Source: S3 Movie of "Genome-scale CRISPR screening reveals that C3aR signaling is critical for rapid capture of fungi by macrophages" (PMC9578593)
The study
The authors look for host genes that affect how mouse macrophages interact with the fungal pathogen Histoplasma capsulatum, and test the role of C3aR, a G-protein coupled receptor for the complement fragment C3a.

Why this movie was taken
It is the drug-treated condition, to be compared with a vehicle-treated movie. J774A.1 mouse macrophage-like cells express Lifeact-mEGFP, which labels F-actin (green); the Histoplasma yeast express mCherry (red). The cells were given the C3aR antagonist SB290157 (10 µM) about 5 min before yeast were added at 5 per macrophage, with a brief spin, in medium with 10% serum at 37°C and 5% CO2. Live spinning-disk confocal, 20X objective, one panel with green and red merged; the matching DIC channel is a separate file. One frame every 90 s; the printed clock runs from 0 to 60 min (the methods state 45 min of imaging). Scale bar 20 µm.

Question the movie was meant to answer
With the C3aR antagonist present, how do the macrophage's shape and F-actin behave over time, and what contact, if any, occurs between the cell and the yeast?

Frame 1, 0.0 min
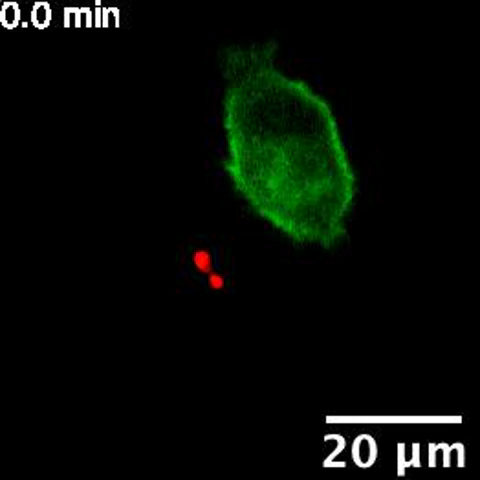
A macrophage finds yeast by sensing soluble cues, extending actin-driven protrusions, and gripping the particle with surface receptors before actin wraps it into a phagosome. In serum, complement deposited on a microbe marks it for receptors such as CR3, while the released fragment C3a can signal through C3aR, a Gi-coupled receptor that in other cells feeds into actin remodelling and migration. SB290157 should block that C3a input while leaving opsonin and fungal-wall receptors available, so the test is whether this cell can still polarize, reach and capture the yeast. The drug has also shown agonist and off-target activity elsewhere, so one treated cell cannot settle the mechanism.

At the start the macrophage is elongated, roughly 30 µm long, and Lifeact reports a nearly continuous F-actin cortex with short projections along the flank and at one end. A faint, ragged sheet at the opposite end is probably a thin lamella or ruffle, and it points away from the yeast. The Lifeact-poor area near that sheet is probably the nucleus, though a large vacuole is possible. The mCherry yeast is a pair of joined cells, probably mother and bud, about 9 µm from the nearest cortex. There is no contact in this plane, and no actin cup or protrusion aimed at it.

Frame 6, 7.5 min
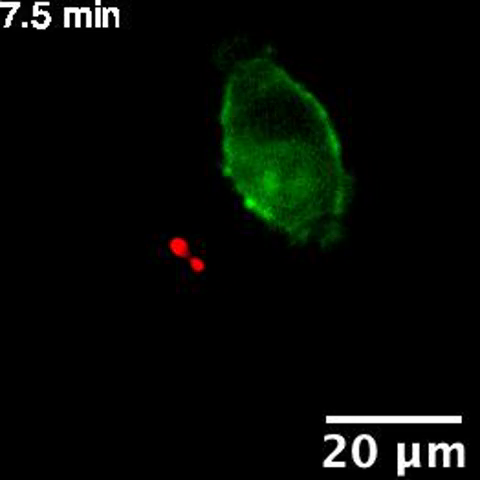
The macrophage keeps remodelling its cortex in place but has not polarized or moved toward the yeast. Lifeact-marked actin foci come and go around the edge, first on several sides. By 7.5 min the strongest patch lies on the flank facing the yeast, but it pushes out no protrusion or cup. It is probably local actin assembly in a small ruffle or fold; one brief patch is not evidence of directed sensing. The thin sheet on the far side persists but is fainter, perhaps partly because it left the focal plane or bleached, while the cell body nearly keeps its length and position.

The yeast pair swings through large angles within single 90 s steps, drifts to roughly 5–6 µm from the cortex between 1.5 and 6 min, then back to about 10 µm in one step. Histoplasma yeast do not swim, so this is probably thermal motion or medium flow acting on a loose particle. The two cells turn together, supporting the mother–bud reading, and the macrophage has no visible grip on them.

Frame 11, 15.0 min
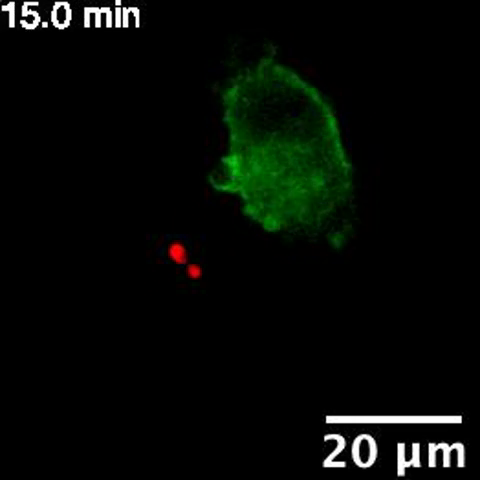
The macrophage is ruffling vigorously around its edge but still does not polarize. Lifeact-marked folds form on the flank away from the yeast at 10.5–12 min, then a patch thickens on the opposite upper flank at 13.5 min. By 15 min an actin-rimmed loop about 4–5 µm across stands out from the yeast-side flank. The 7.5 min patch faded without becoming a protrusion, so it was not a lasting leading edge. Lifeact-rich spots within the body outline at 12–13.5 min may be ruffles or adhesion-linked actin outside the rim. Meanwhile the body has become about 3 µm shorter and 1–2 µm wider than at the start, at nearly constant area, so it is slowly rounding rather than elongating toward a target.

The loop is probably a curled ruffle or macropinocytic cup, the way macrophages sample fluid; a bleb regaining its cortex could look similar. It holds no mCherry and lies about 10 µm from the yeast, so it is not a cup around this pair. Actin assembly therefore continues with the antagonist present, but without a sustained direction.

The yeast pair stays in place and mostly rocks, swinging less than before, perhaps because it is settled or loosely tethered to the substrate. The macrophage has still not touched it in this plane.

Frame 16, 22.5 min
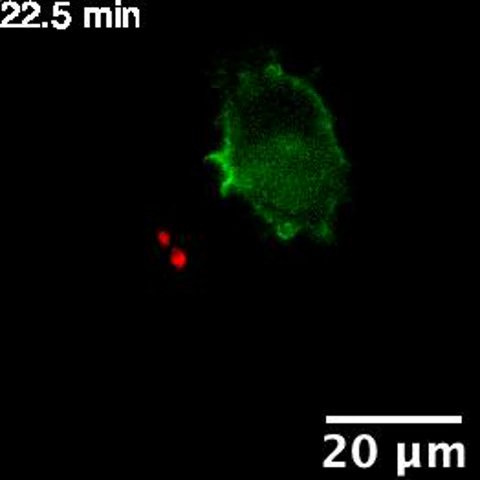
The macrophage keeps starting ruffles and dismantling them within minutes, so its cortex is active but no protrusion matures into a leading edge. The loop seen at 15 min is gone by 16.5 min, and by 18 min a thin projection extends from the flank away from the yeast, shrinking to a knob by 19.5 min as the yeast-side cortex smooths out. Lifeact then builds again on the yeast-side flank at 21 min, and by 22.5 min forms a strong two-pronged ridge near the site of the earlier loop. Repeated assembly there could reflect a weak bias toward the yeast or simply a ruffle-prone stretch of cortex. The ridge is still about 10 µm short of the yeast, and a small actin ring at the adjacent end, probably a ruffle or macropinocytic cup, contains no mCherry.

The yeast pair swings widely again before steadying after 19.5 min. The larger cell stays nearly fixed while the smaller pivots around it, which supports loose tethering to the substrate rather than pulling by the macrophage.

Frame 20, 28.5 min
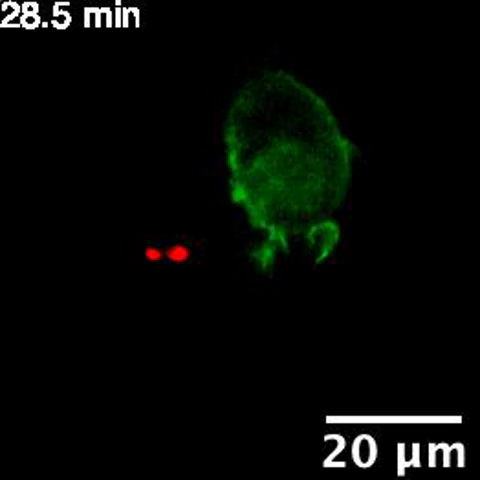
The macrophage now concentrates its ruffling at one end, the first hint of asymmetry after scattered activity. The yeast-side ridge loses its prongs by 24 min, becomes a thin pointed fold at 25.5 min and a dense actin knob at 27 min, then shrinks. Meanwhile small loops at the adjacent end rearrange, and between 27 and 28.5 min two Lifeact-rich structures about 6 µm long appear there: a ragged projection and a curled hook. At that speed they are probably ruffles driven by branched-actin assembly, the hook perhaps a macropinocytic cup starting to close, though folds moving into the focal plane could contribute. The opposite end has smoothed and its thin sheet is no longer visible, so protrusion may be shifting between ends.

Both structures extend along the cell's long axis rather than at the yeast, and contain no mCherry. The nearer one still stops about 9 µm short. The larger yeast cell holds its place while the smaller pivots, again consistent with tethering to the substrate and no macrophage grip.

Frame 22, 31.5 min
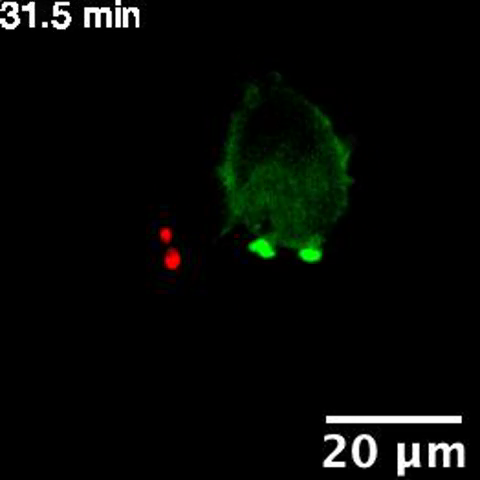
The macrophage's biased end goes through a fast cycle of spreading and collapse. By 30 min the projection and hook have given way to a Lifeact-rich fold joined to a thin sheet about 16 µm across. The gap between sheet and body suggests a ruffle arching through the focal plane, not a shed fragment. By 31.5 min the sheet is gone, leaving two intense actin foci, each about 4 µm across. They are probably ruffles folding back and compacting, perhaps around fluid-filled cups; folds seen end-on could also look this bright. The body margin behind them has advanced about 3 µm, so this end may be starting to spread, though the opposite end has not retracted.

The foci hold no mCherry and sit about 10 µm from the yeast, so they are not phagocytic cups around this pair. A new thin spike on the yeast-side flank still stops roughly 7 µm short. The smaller yeast cell pivots around the larger without macrophage contact.

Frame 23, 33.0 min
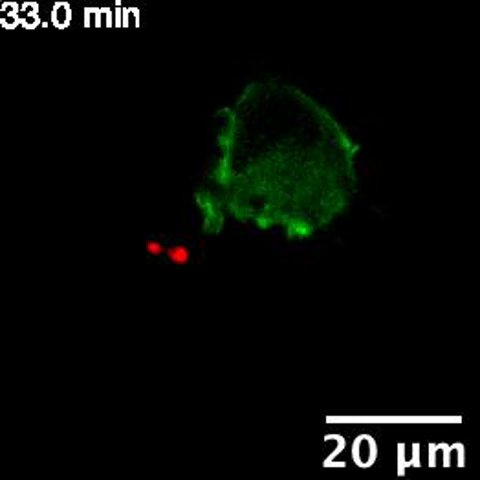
The macrophage shifts its main protrusion from the end to the yeast-side flank, while the end draws back. The two intense actin foci shrink and dim as that margin retreats about 3 µm, as expected if ruffles are folding in and their F-actin is being disassembled. This reverses the advance I took at 31.5 min as possible spreading.

Near the site of the earlier thin spike, a Lifeact-positive ruffle about 6 µm long now stands off the flank, probably joined to the body outside this plane. It comes within roughly 4 µm of the larger yeast cell, the closest approach so far. It could be a probing protrusion, but ruffles have formed and collapsed on this flank before, so directed sensing is not established. A small Lifeact-poor hole near the retracting end may be a macropinosome.

The yeast pair swings again, its larger cell shifting about 1 µm toward the macrophage. There is still no contact or cup.

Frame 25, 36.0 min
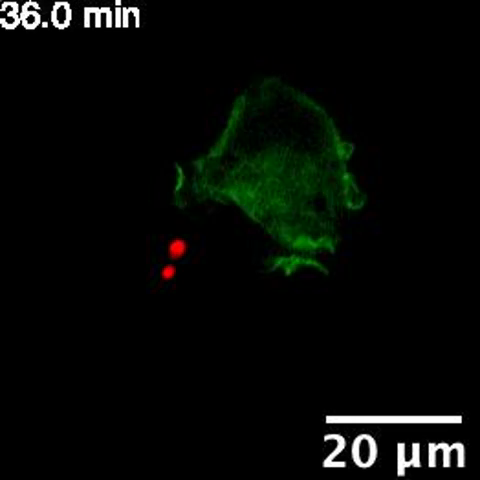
The macrophage now spreads on two fronts at once, so the shift to the yeast-side flank at 33 min did not last. By 34.5 min that flank's ruffle is gone, leaving a compact Lifeact-rich knob, probably folded and withdrawn, while the retracted end pushes out again as an actin-rimmed loop. By 36 min the flank has broadened into a wedge about 3–4 µm beyond its 34.5 min margin, with a thin actin arc ahead of it. The end carries a similar arc. Both arcs are probably ruffling edges of thin lamellae whose connection to the body is too dim or out of plane to see. The concave border between the two could reflect cortical tension strung between adhesions.

The flank protrusion points past the yeast, stopping about 5 µm short, while small loops form on the opposite flank. Spreading is therefore brisk but still divided. The smaller yeast cell pivots around its nearly fixed partner, with no contact or cup.

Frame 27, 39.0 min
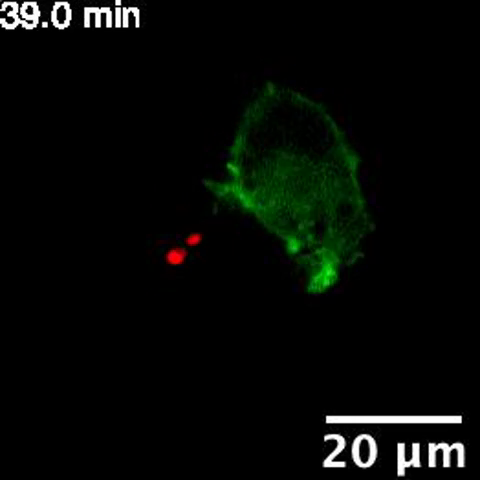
The macrophage withdraws its yeast-side protrusion and extends instead at the biased end and along the flank away from the yeast. By 37.5 min the yeast-side wedge and its arc have given way to compact, looped Lifeact-rich folds, roughly 5 µm behind where the arc was, as expected if a poorly anchored lamella curls in and is pulled back by the contractile cortex. Meanwhile the end fans out into angular ruffles, and a curved projection with a faint sheet extends from the far flank. By 39 min the lower part of that flank has advanced about 3 µm, probably as the sheet fills with cytoplasm, while the end ruffles have compacted into one dense, blunt actin lobe. Lifeact-poor holes nearby are probably macropinosomes.

A new spike about 5 µm long rises from the yeast-side flank but points past the yeast, its tip some 8 µm away. Actin assembly remains vigorous, and for now its largest protrusions lead away from the yeast. The smaller yeast cell pivots to the macrophage-facing side, still without visible contact or a cup.

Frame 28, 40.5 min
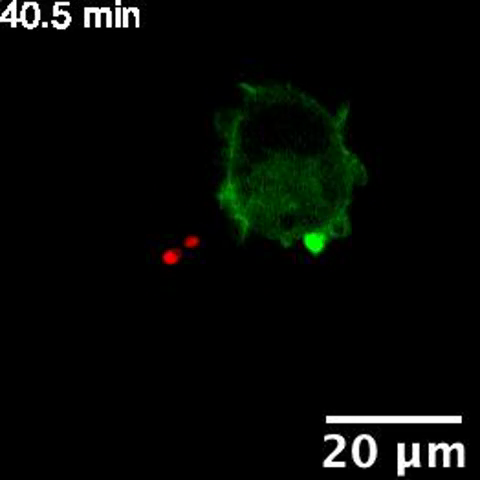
The macrophage pulls in its biased end, so the body shortens from about 30 to 26 µm in one 90 s step and returns to roughly the length it had at 27 min. The blunt actin lobe withdraws roughly 5–6 µm and condenses into an intense Lifeact focus about 3 µm across. This is probably a ruffle collapsing under actomyosin contraction after its adhesions let go, though membrane folds stacked in the focal plane would add brightness. The lower part of the far flank also draws back about 3 µm, so its advance lasted only about one frame.

As that end withdraws, small spikes, a loop and a faint sheet appear around the rest of the edge, returning protrusion to several sides. The lower yeast-side flank bulges outward about 3 µm, and its spike is replaced by a Lifeact-rich fold and a new pointed projection. Both stop about 6 µm from the smaller yeast cell, so this may be cytoplasm redistributing rather than directed reach. The yeast pair barely moves and remains untouched; the bright focus contains no visible mCherry.

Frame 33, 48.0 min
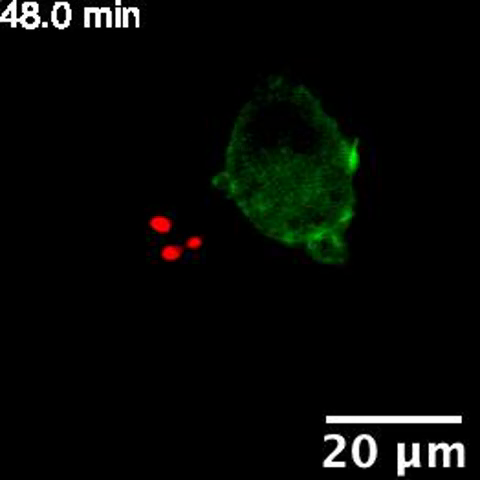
The macrophage makes its closest reach toward the yeast but does not capture it. At 42 min a curved, Lifeact-rich projection extends from the yeast-side flank to within about 0.5 µm of the smaller yeast cell. In the matching transmitted-light movie its thin tip meets that cell's edge, so a brief touch is likely, though depth could hide a gap. By 43.5 min it has folded back into a dense actin patch, leaving the pair in place. If receptors engaged, they neither held the yeast nor triggered a visible cup; with ruffles forming all around this cell, including a matching projection on the far flank, the reach may have been chance.

The macrophage then protrudes from its biased end, ending in a kinked ruffle at 45 min that leads away from the yeast. That ruffle collapses by 46.5 min, and by 48 min a loop about 5 µm across replaces it, probably a macropinocytic cup, without mCherry. The intense focus of 40.5 min shrinks by 42 min and is gone by 43.5 min, consistent with transient ruffle compaction.

A third yeast cell appears beside the pair at 48 min, too abruptly for budding, so it probably drifted or settled into the plane. It too remains untouched.

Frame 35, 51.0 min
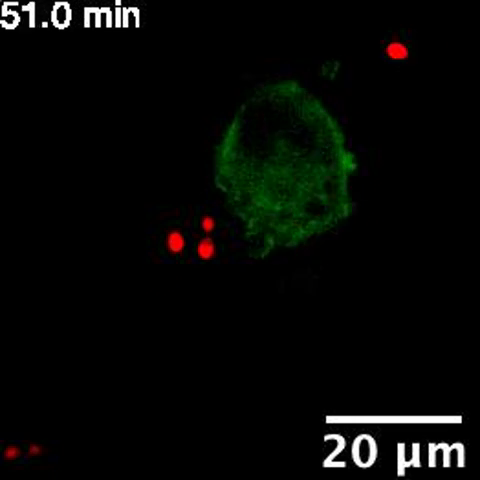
The yeast come closer to the macrophage mostly by their own displacement, while the macrophage keeps ruffling without a sustained reach. By 49.5 min its end loop is gone, leaving Lifeact-poor holes nearby that are probably macropinosomes. A hooked projection about 5 µm long extends from the far flank, and a short spike from the yeast-side flank. By 51 min both have given way to a small actin knob and low, ragged folds, with the yeast-side margin bulging about 1 µm.

Between 49.5 and 51 min the pair and the third yeast cell shift about 4–6 µm, bringing the pair to roughly 3 µm from the cortex. No Lifeact-positive process connects to them, and other yeast appear elsewhere, so flow or settling is more likely than pulling, though an out-of-plane process could be missed. This weakens my tethering interpretation: any anchor was at best temporary.

A small detached-looking actin ring beyond the opposite end is probably a ruffle tip; it contains no mCherry. No contact or cup is visible.

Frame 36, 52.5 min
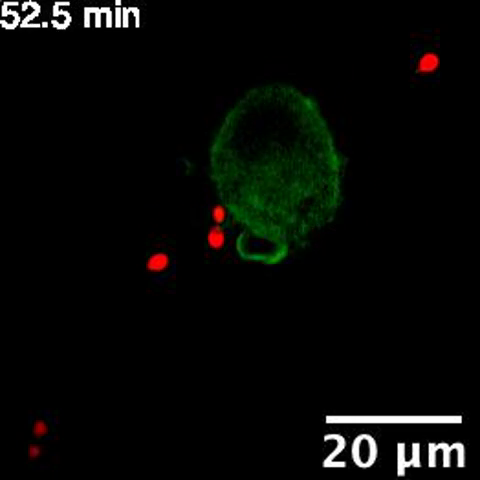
The macrophage folds its scattered end ruffles into one large cup, while the yeast pair comes to rest almost against its cortex. Within 90 s the ragged folds give way to a smooth Lifeact-rich loop about 7 by 5 µm, enclosing a dark, mCherry-free space. This is probably a macropinocytic cup or curled ruffle, the largest so far. It stands about 2 µm from the larger yeast cell but does not enclose it. The rest of the cortex smooths, the far-flank knob shrinks, and the body shifts about 1 µm toward the yeast.

The pair moves about 2 µm closer, leaving the smaller cell within about 1 µm of the cortex, so contact is possible but unresolved. The third yeast cell moves about 4 µm the other way, so uniform flow no longer explains both. Independent drift is likely, though pulling by an unseen process remains possible. Lifeact shows no strong enrichment or cup around the smaller cell, so there is proximity without visible engulfment.

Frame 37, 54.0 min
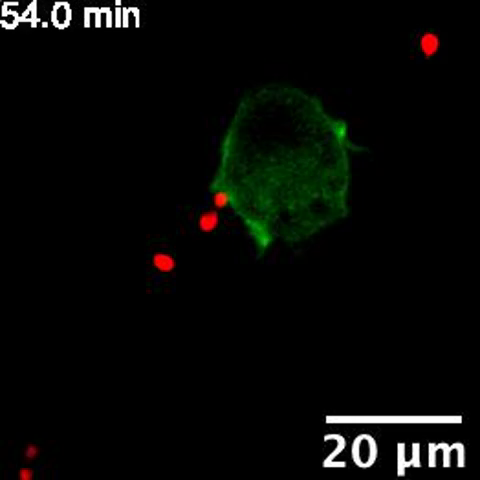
The macrophage and the yeast pair now appear to be in contact, the first convincing case in this movie. The smaller yeast cell has moved about 2 µm and its mCherry signal meets and slightly overlaps the Lifeact-marked cortex, although overlap in depth could mimic touching. Just beside it the cortex forms a pointed lip. The margin above has drawn in about 2 µm while this lip stayed put, so the membrane may be anchored there, either to the yeast through receptors or to the substrate. The lip could also be the start of a cup, but it covers only one side, and the larger yeast cell remains free.

The strongest actin is elsewhere. The large loop is gone, leaving a dense wedge about 8 µm from the contact, and a bright focus and thin fibre mark the far flank. Two Lifeact-poor holes near the former loop are probably macropinosomes. Contact has therefore not yet focused actin assembly on the yeast.

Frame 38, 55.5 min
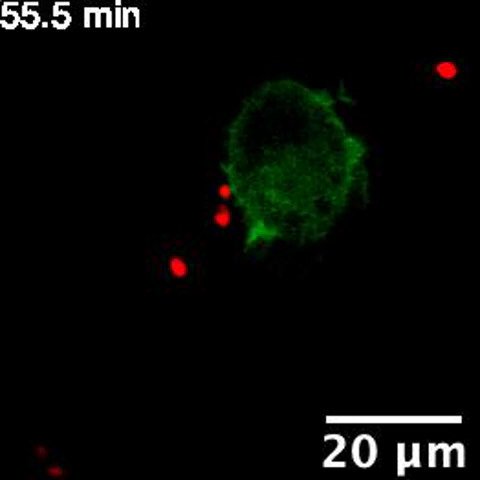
The macrophage keeps the smaller yeast cell at its surface but does not begin to engulf it. The cortex there draws back about 1 µm, and the yeast moves with it, still touching or nearly so, while its larger partner swings in to within about 2 µm of the membrane. This could be weak receptor-mediated adhesion, but the third yeast and more distant ones also shift the same general way, so flow may simply be pressing the pair against the cell.

The pointed lip has given way to a thin spike about 3 µm from the yeast, so it was probably a passing fold rather than the start of a cup. Lifeact stays weak at the contact; overall cortical dimming may partly reflect a focus change.

Actin assembly continues elsewhere: the dense wedge persists as a triangular ruffle, and on the far flank the focus and fibre are replaced by a broad fold, a thin sheet and a second patch. Contact has still not redirected protrusion toward the yeast.

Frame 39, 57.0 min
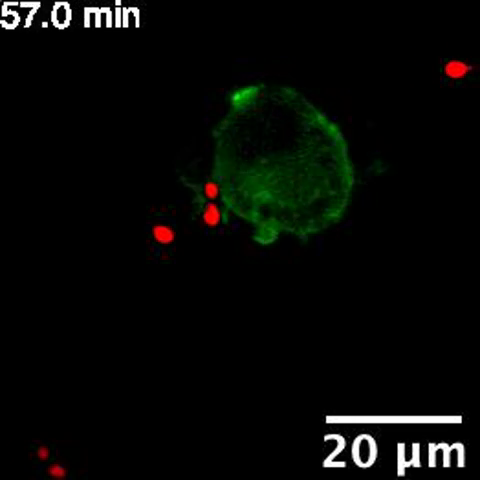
The macrophage now has F-actin on both sides of the yeast pair, the strongest sign so far that it is engaging them. Faint, ragged Lifeact-positive processes appear beyond the pair, reaching about 4 µm past it, and a short prong stands between the larger yeast cell and the body. This may be an early, uneven cup or a thin ruffle passing over or under the yeast. No continuous actin rim closes around either cell, so engulfment is not shown.

The yeast-side margin advances about 2 µm and the pair moves outward with it. The pair has now followed the cortex both inward and outward, which fits weak adhesion. However, the untouched third yeast moves about 5 µm in the same step, with a similar outward component, so flow or pushing by the membrane could explain the motion as well.

The brightest actin is still elsewhere: a new patch about 4 µm long at the opposite end. The triangular ruffle becomes a rounded, probably cup-like knob without mCherry, and the far flank smooths as the body widens.

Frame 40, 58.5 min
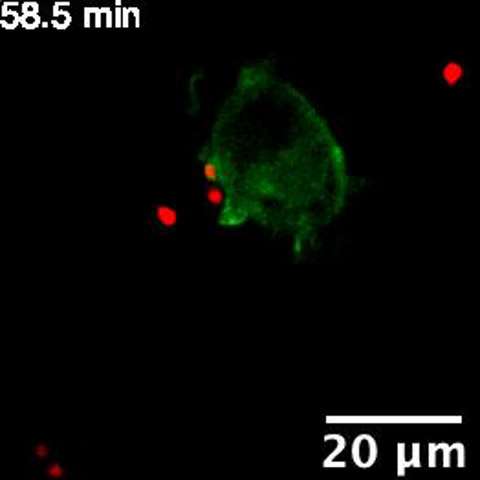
The macrophage now has F-actin overlapping the smaller yeast cell, its most intimate contact so far and possibly the start of uptake. Lifeact coincides with that cell's mCherry, strengthens in the adjoining cortex, and marks a small tuft just beyond it. This could be membrane climbing over the yeast or a fold lying above or below it; its outer side is still bare, so no closed rim is resolved. The larger cell remains outside, in a concave pocket bordered by a new Lifeact-rich lobe about 4 µm wide. In the matching transmitted-light movie the pair loses its crisp outline, so it has probably changed depth or been covered by membrane. The ragged processes seen beyond the pair at 57 min are gone, so they were probably a passing ruffle.

The pair slides about 3 µm along the cortex, but the untouched third yeast shifts by the same amount in the same direction, so local flow probably contributes and the sliding itself is no evidence of adhesion.

Actin is still not devoted to the contact. The opposite end extends about 3 µm, and a thin arc beside it is probably a lamella's edge. The cup-like knob is lost, and a spike forms at the biased end.

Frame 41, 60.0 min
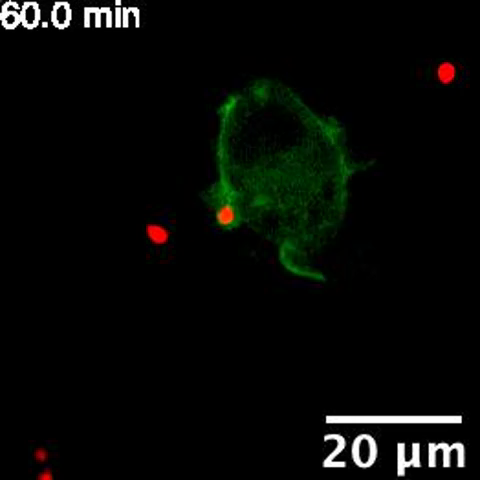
The macrophage now has F-actin around most of one yeast cell, the best evidence yet for an early phagocytic cup. Lifeact rims this cell in a nearly complete ring, thinnest on its outer side, is weaker over its centre, and thickens in the adjoining cortex. Judged by its size it is probably the larger cell, which was still free at 58.5 min and has moved about 3 µm into the site of the former actin lobe. The smaller cell, which F-actin already overlapped, is no longer seen; it may be stacked above or below its partner, or carried out of focus. A closed phagosome is not resolved.

The third yeast makes the same shift along the flank, so flow may have carried both, but it moves away from the macrophage while this one moves about 1.5 µm inward. That inward step fits receptor-mediated gripping, without proving it.

A Lifeact-rich band about 15 µm long now runs from the yeast along that flank, perhaps tensed cortex. Actin also still builds elsewhere, as a hooked ruffle about 8 µm long at the biased end and a far-flank spike, while the opposite end retracts about 2–3 µm.

Thus this treated cell ruffled throughout but engaged yeast only late, largely after they drifted close. One treated cell cannot show that C3aR blockade caused this.

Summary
A macrophage captures yeast by bringing membrane receptors into contact with them, then assembling F-actin around the particle. With the C3aR antagonist present, this macrophage kept building and dismantling Lifeact-marked ruffles, but its body stayed within about 3 µm of its start apart from passing protrusions. It slowly rounded, from about 30 to 26 µm long by 27 min at nearly constant area. Until about 24 min the ruffles were scattered around the cortex. From 27–28.5 min the largest arose mainly at one end, with others on the flanks, and most collapsed within one or two frames; at 40.5 min an end lobe withdrew into a bright actin focus. Lifeact in the body roughly halved by about 30 min, probably from bleaching, so overall dimming is not evidence of F-actin loss.

The yeast pair started about 9 µm away. A projection came within about 0.5 µm at 42 min, probably touching briefly, but withdrew without capture. The pair shifted closer at 49.5–52.5 min, probably by drift, and apparently touched the cortex at 54 min. F-actin did not clearly gather there until 57–58.5 min. At 60 min Lifeact rimmed most of one yeast cell, probably an early phagocytic cup.

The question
The movie answers the descriptive question partly. The macrophage remains dynamic: its F-actin forms ruffles, spikes and loops throughout (28.5 and 40.5 min), but no protrusion becomes a lasting leading edge, and none shows sustained direction toward the yeast. A likely brief touch occurs at 42 min, apparent contact from 54 min, and probable partial engulfment at 60 min. One focal plane cannot separate overlap from enclosure, and no closed phagosome is resolved.

The vehicle-treated movie from the same study looks different. That macrophage extends one actin-rich protrusion toward yeast about 20 µm away, covers them by 9–10.5 min, and holds them in a Lifeact-poor vacuole by about 15 min. The contrast fits a role for C3aR in directing protrusion, while ruffling itself persists here without it. It is still one cell per condition, and the vehicle cell was already ruffling mainly on sides facing the yeast at time zero. Many cells and a check such as C3aR-deficient macrophages are needed, because SB290157 can act as a C3aR agonist in transfected cells and partially activates C5aR2 (PMC7859635).

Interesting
1. The macrophage forms mCherry-free actin loops (15, 48, 52.5 min), with Lifeact-poor holes nearby at 49.5 and 54 min. The matching transmitted-light movie shows rounded vacuoles up to about 3 µm wide along the yeast-side flank at 31.5–36 min and near the biased end at 42–45 min. The cell probably keeps macropinocytosing despite the drug. Confidence is moderate; fluorescent dextran uptake, with and without EIPA, would test it.

2. F-actin gathered around the yeast several minutes after apparent contact, while ruffling continued elsewhere. In peritoneal macrophages, CR3 takes up red cells by slow sinking (10–25 min) or by cups that arise sporadically from retractable ruffles (PMC7948798); CR3 is also known to engage Histoplasma (PMC4488469). Late, ruffle-assisted uptake through CR3 is therefore one guess here. Confidence is low, because depth overlap could hide the true contact time. Yeast placed on the cell with optical tweezers, fast 3D imaging and CR3 blockade would test it.

3. Ruffles returned repeatedly to the same end and yeast-side flank without the cell migrating. These may be ruffle-prone regions whose protrusions lack stable adhesion. The recurrence is fairly clear, the cause uncertain. Mapping ruffle angles across cells, with and without yeast, while imaging paxillin would test it.

